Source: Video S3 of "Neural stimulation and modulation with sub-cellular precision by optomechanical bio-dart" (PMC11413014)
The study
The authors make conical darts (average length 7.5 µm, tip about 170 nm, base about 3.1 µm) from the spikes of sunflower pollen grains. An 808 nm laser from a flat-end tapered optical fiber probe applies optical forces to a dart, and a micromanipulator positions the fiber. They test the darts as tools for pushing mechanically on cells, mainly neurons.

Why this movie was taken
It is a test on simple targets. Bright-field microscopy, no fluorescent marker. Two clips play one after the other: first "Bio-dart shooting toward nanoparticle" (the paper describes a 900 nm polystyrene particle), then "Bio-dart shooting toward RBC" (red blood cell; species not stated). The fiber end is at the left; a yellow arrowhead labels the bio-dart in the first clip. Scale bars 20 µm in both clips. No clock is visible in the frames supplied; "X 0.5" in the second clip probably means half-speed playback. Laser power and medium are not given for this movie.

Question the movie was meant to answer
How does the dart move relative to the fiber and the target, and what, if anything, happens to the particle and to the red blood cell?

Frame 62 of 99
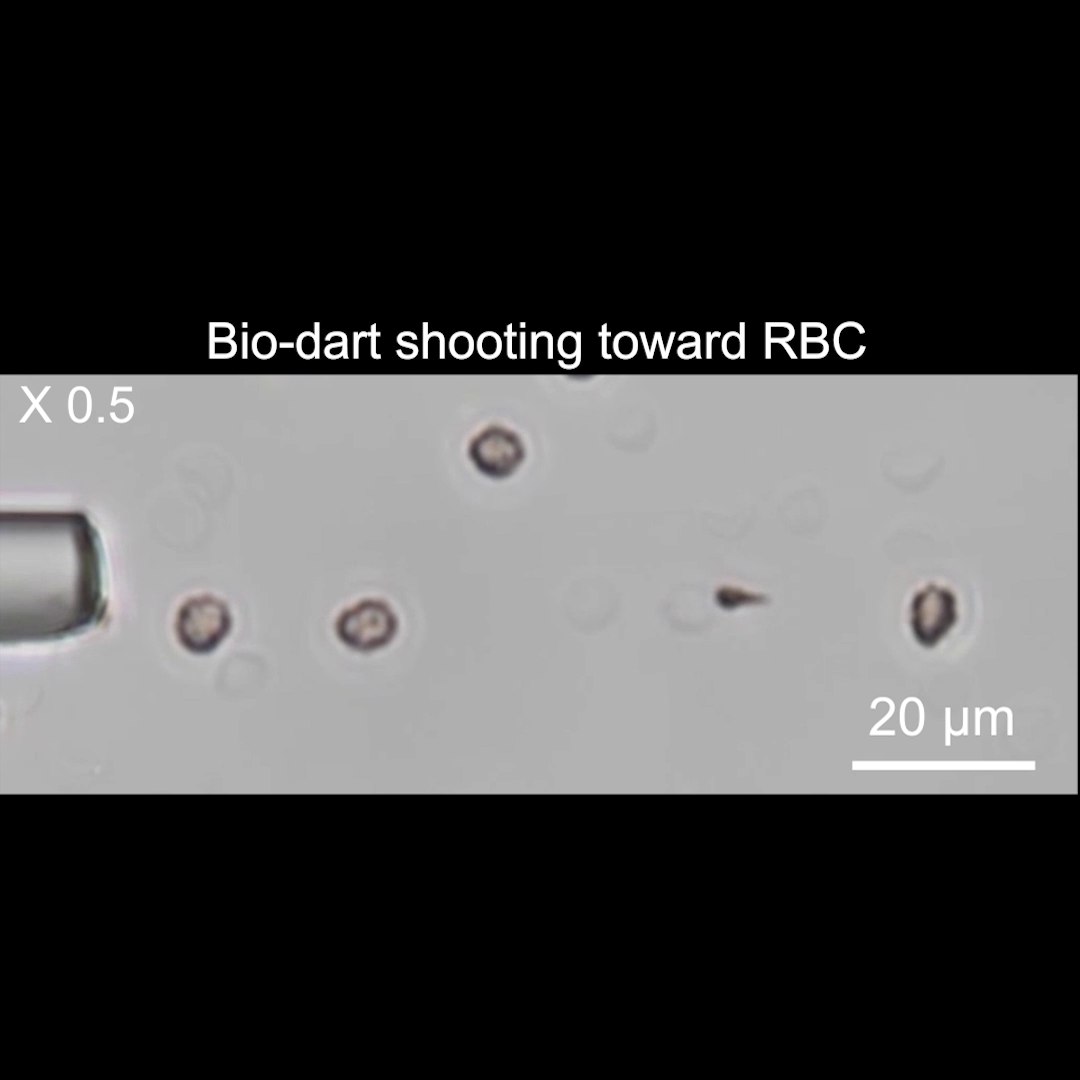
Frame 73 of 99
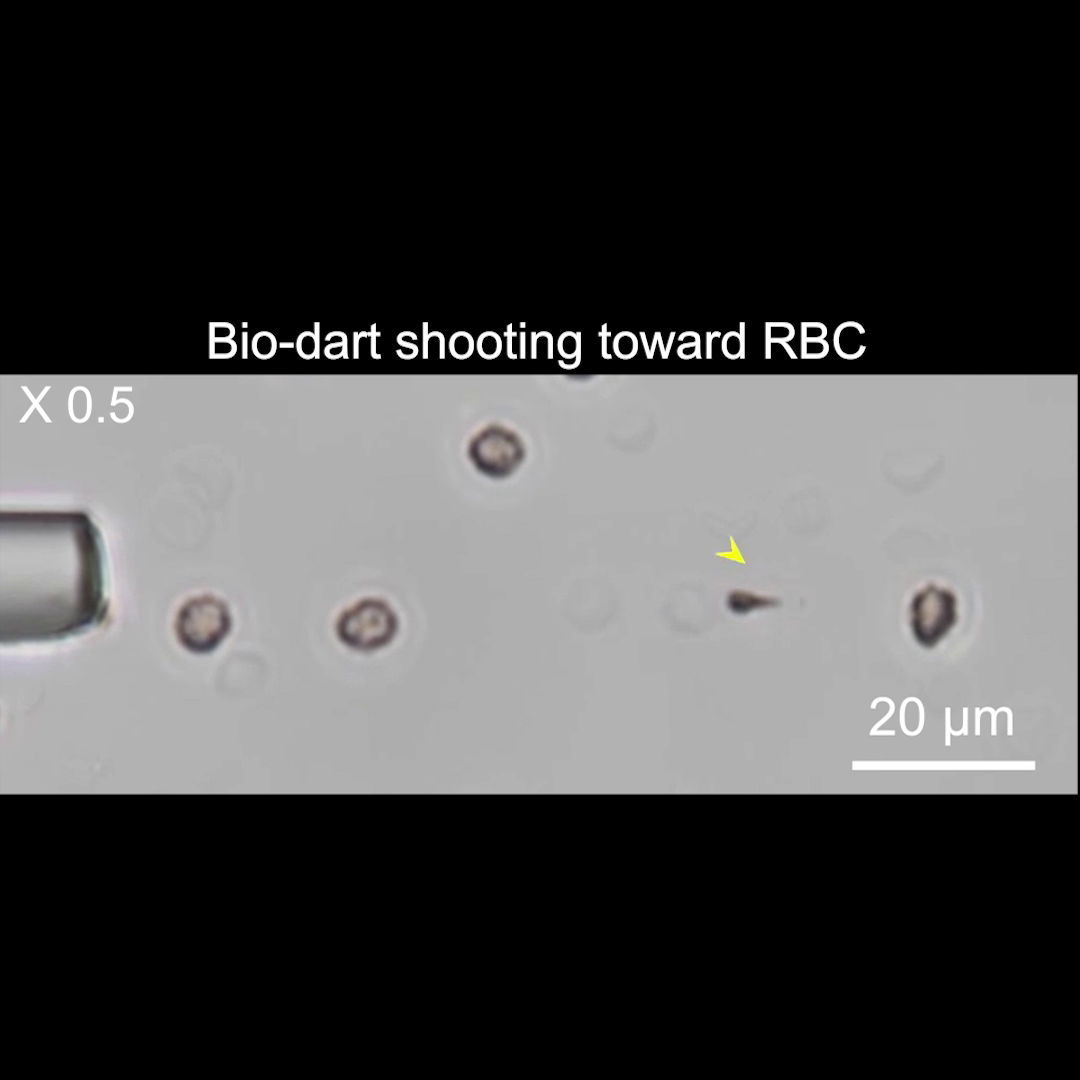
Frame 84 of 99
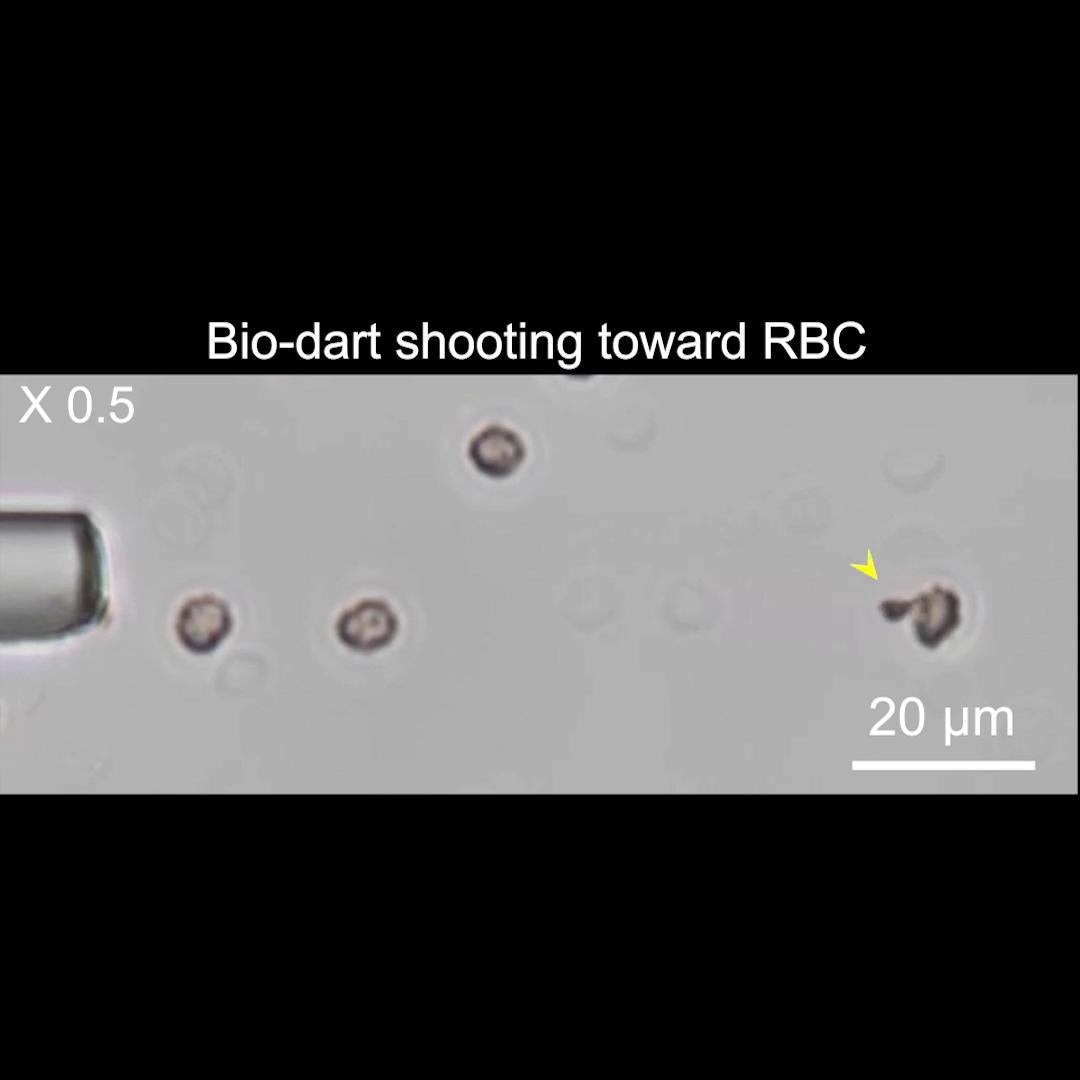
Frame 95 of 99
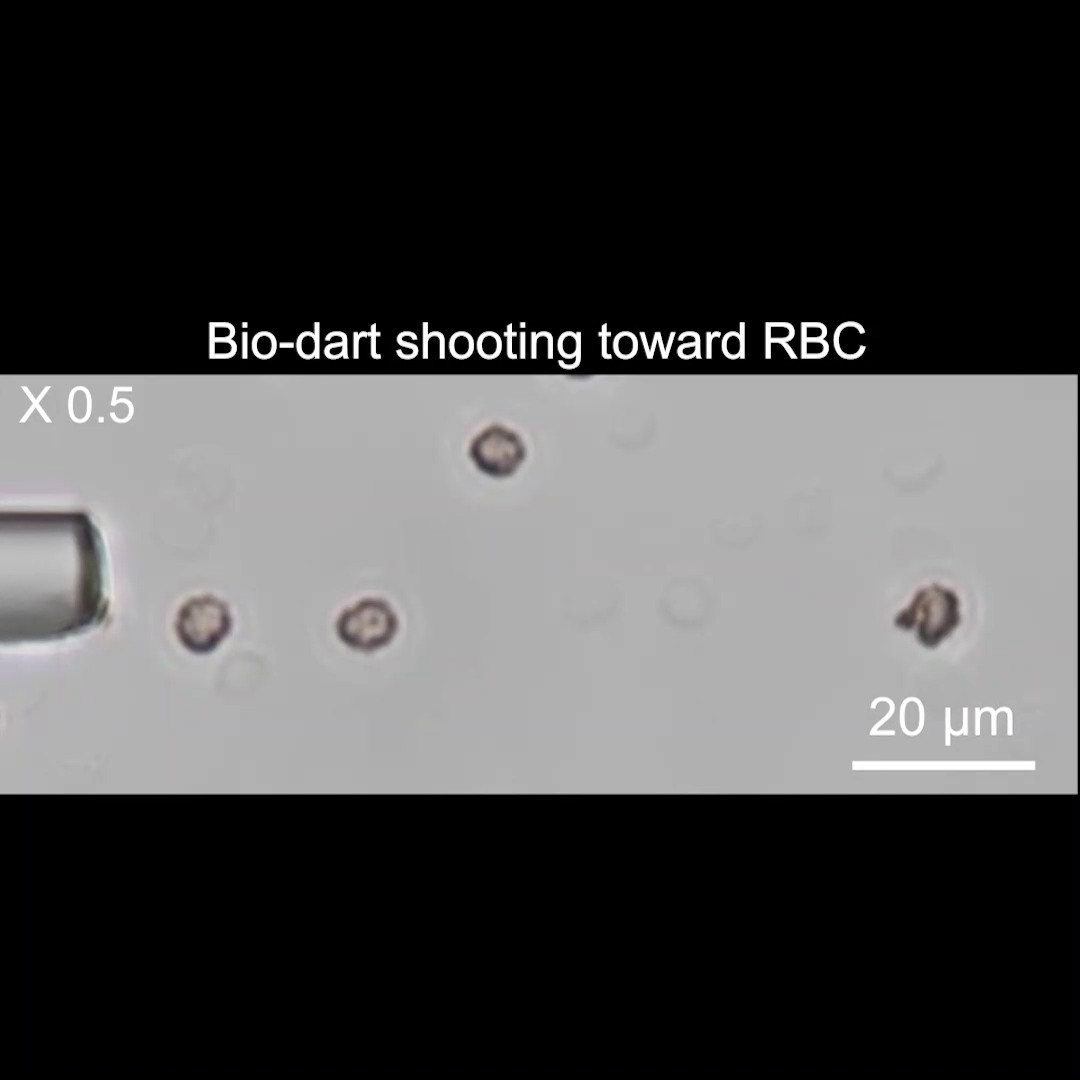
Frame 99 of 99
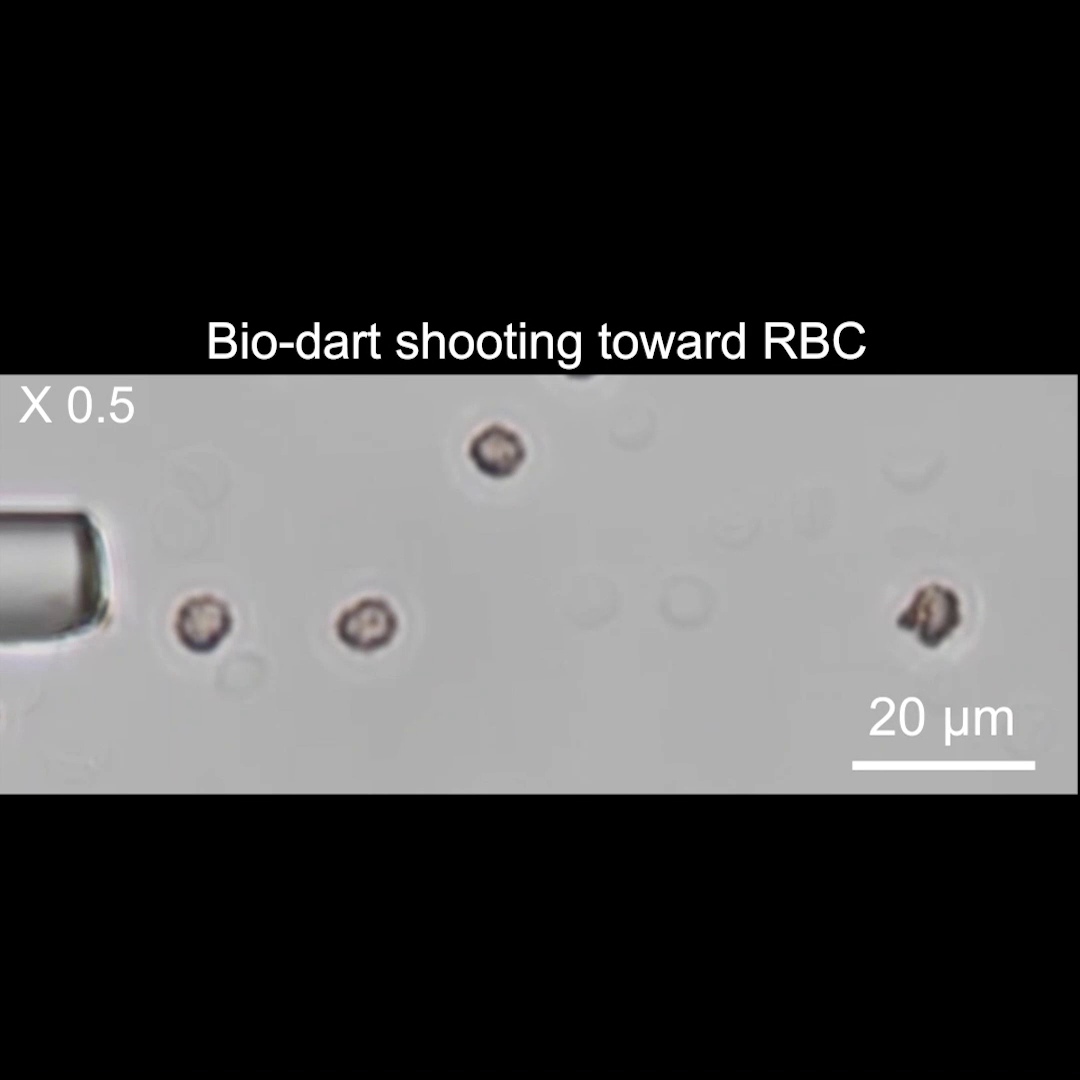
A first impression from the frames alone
The dart overlaps the cell farther than weak optical force would be expected to dent it. Seen: most of the roughly 6 µm cone disappears into or across the cell outline by frame 99, and the cell is only about 5 µm wide, yet its far edge neither bulges nor moves. Established: at low Reynolds number the pushing force about equals the drag at the pre-contact speed, and for a micrometre-sized body moving tens of micrometres per second that is of order a piconewton. Red cell shear elasticity is several micronewtons per metre, so such a force should dent the cell far less than micrometres, and rupture usually needs much more force. Inference: if the real speed is in this range, the tip more likely slid over or under the cell, or tilted in depth, than dented or pierced it deeply. The frame rate is not given, so the force is only an order-of-magnitude guess. This weakens the notes' preference for a dent.

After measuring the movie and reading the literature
Light-driven dart dents cell slightly, then swings sideways
In one red blood cell the pollen-spike dart seems to sink in deeply, but frame by frame it probably makes only a sub-micrometre dent and then swings round to lie against the cell's flank, and a dart that hits one neuron in another movie swings more clearly.

The decisive test, a side view or membrane-dye stack, does not exist for this cell, so what follows is a two-dimensional reading of one red cell and one impact.

A pollen-spike dart pushed by light strikes the cell, and by the last frame much of it lies within the cell's outline. The first reader argued that a piconewton push cannot dent a cell so far. The overlap is real: dart area outside a dilated cell mask falls from 8.7 to 3.0 µm². Two corrections are needed.

First, the cell responds. After contact the near rim is displaced 0.84 µm and the far rim 0.36 µm the same way; six rims of three other cells move at most 0.08 µm. The far edge stays displaced to the end. The excess, about 0.5 µm, is a likely local dent. Against this, some shift is already present in frames 78-80, which lowers the excess to about 0.3 µm, and the dart's shadow may contribute.

Second, the dart does not simply vanish inward. Its base moves sideways as well as forward, and a dark oblique ridge appears along the flank beside a bright gap. Fitted angles drift from 51 to 70 degrees in frames 92-99, so the exact angle is not known. In the one other movie with a cell hit, a neuron, the turn is clear: +2 to -42 degrees with the leading edge fixed to within 3 px. Its apparent length dips from 7.2 to 6.3 µm before rising to 7.5 µm, so a brief tilt in depth is possible. A dart passing a cell in blood stays axial.

Force is inferred. Figure time stamps suggest about 45-75 µm/s, hence about 1-6 pN depending on wall drag; the paper's calculated force is also a few pN. Scaling a published 30.5 pN, 1.28 µm indentation gives 0.3-0.8 µm at 3-5 pN for blunt to moderately sharp tips, and about 1 µm for the paper's tip size. A sub-micrometre dent needs no unusual force; a dent of several micrometres would.

The paper already says the membrane 'concaved' and shows what looks like this event mirrored, ending soon after contact. I found no dent depth or turn there; supplementary images and Figs 1, 4 and 5 were not viewed. Its contact simulation lists steel-like constants.

Verdict: probably an ordinary shallow dent plus an oblique turn, seen in 2 of 2 hits but clear in one. The cause of the turn, and any effect on pressure, is untested.

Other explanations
1. Slides over or under the cell or tilts in depth, no real dent (about 22%). For: shaft finally overlaps the rim; no z data; S4 length dips by about 12% from frame 104 to 107. Against: far rim also shifts and stays, which shadow on the near side would not give.
2. Deep, micrometre-scale dent or wrapping (about 7%). For: paper says 'concaved'; overlap is large; Hertz scaling with an 85 nm tip reaches 1 µm or more. Against: oblique ridge with a bright gap; far rim moves only about 0.3 µm.
3. Piercing (about 3%). For: paper reports piercing, in its neural-cell experiments, at about 240 µm/s. Against: slower here; outline persists to frame 99, no obvious lysis.
4. Drift, refocus or compression artefact (about 3%). For: about 1 px shift before contact. Against: six control rims move at most 0.75 px, the target 3.3-7.7 px.
Cause of the turn is open in both movies: pinned-tip instability, gradient force, flow or a moved beam. Fibre motion was not measured. By eye from the sheets, the base moves away from the fibre axis in S3 and toward it in S4, so a simple pull to the axis does not fit both.

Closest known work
Nearest opened: PMC8468094 (passages): lateral indentation of red cells by a trapped 4.5 µm bead, 30.52 pN for 1.279 µm, mean shear stiffness 3.37 µN/m. Same: sideways pN-scale dent of a red cell. Differs: calibrated sphere, no free elongated body.
PMC11413014 (source, opened): already reports concavity of what looks like this same red cell. Left as new: an estimate of dent size and the turn after contact.
PMC5960674 (opened, passages): 5-20 pN bead pushes dent neuroblastoma cells by hundreds of nm. Differs: vertical oscillating trap.
PMC13406642 (search result only, not opened): review of optical tweezers on red cells.
Two searches for pushed rods or needles turning at cell contact found no match: weak evidence.

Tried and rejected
Phase correlation of small crops: control shifts up to 0.8 px and no clear target shift, too noisy; replaced by edge and rim tracking. Moment-fitted angle of the part outside the mask (up to 82 degrees) is biased by clipping. Ridge fits at frames 84 and 88 failed or fitted poorly (98 and 27 degrees). First S4 segmentation fragmented and flipped angle; replaced by background subtraction. Left-rim positions after frame 88 mix with the shaft, so the dent uses frames 82-86 only and its persistence is not shown. Frame interval from clip 1 and from Fig. 2i stamps is inconsistent; only a speed range is given. Cell change beside the passing dart in S2 was seen, not pursued. Not run: z or side view (no data), fibre motion, supplementary figure images.

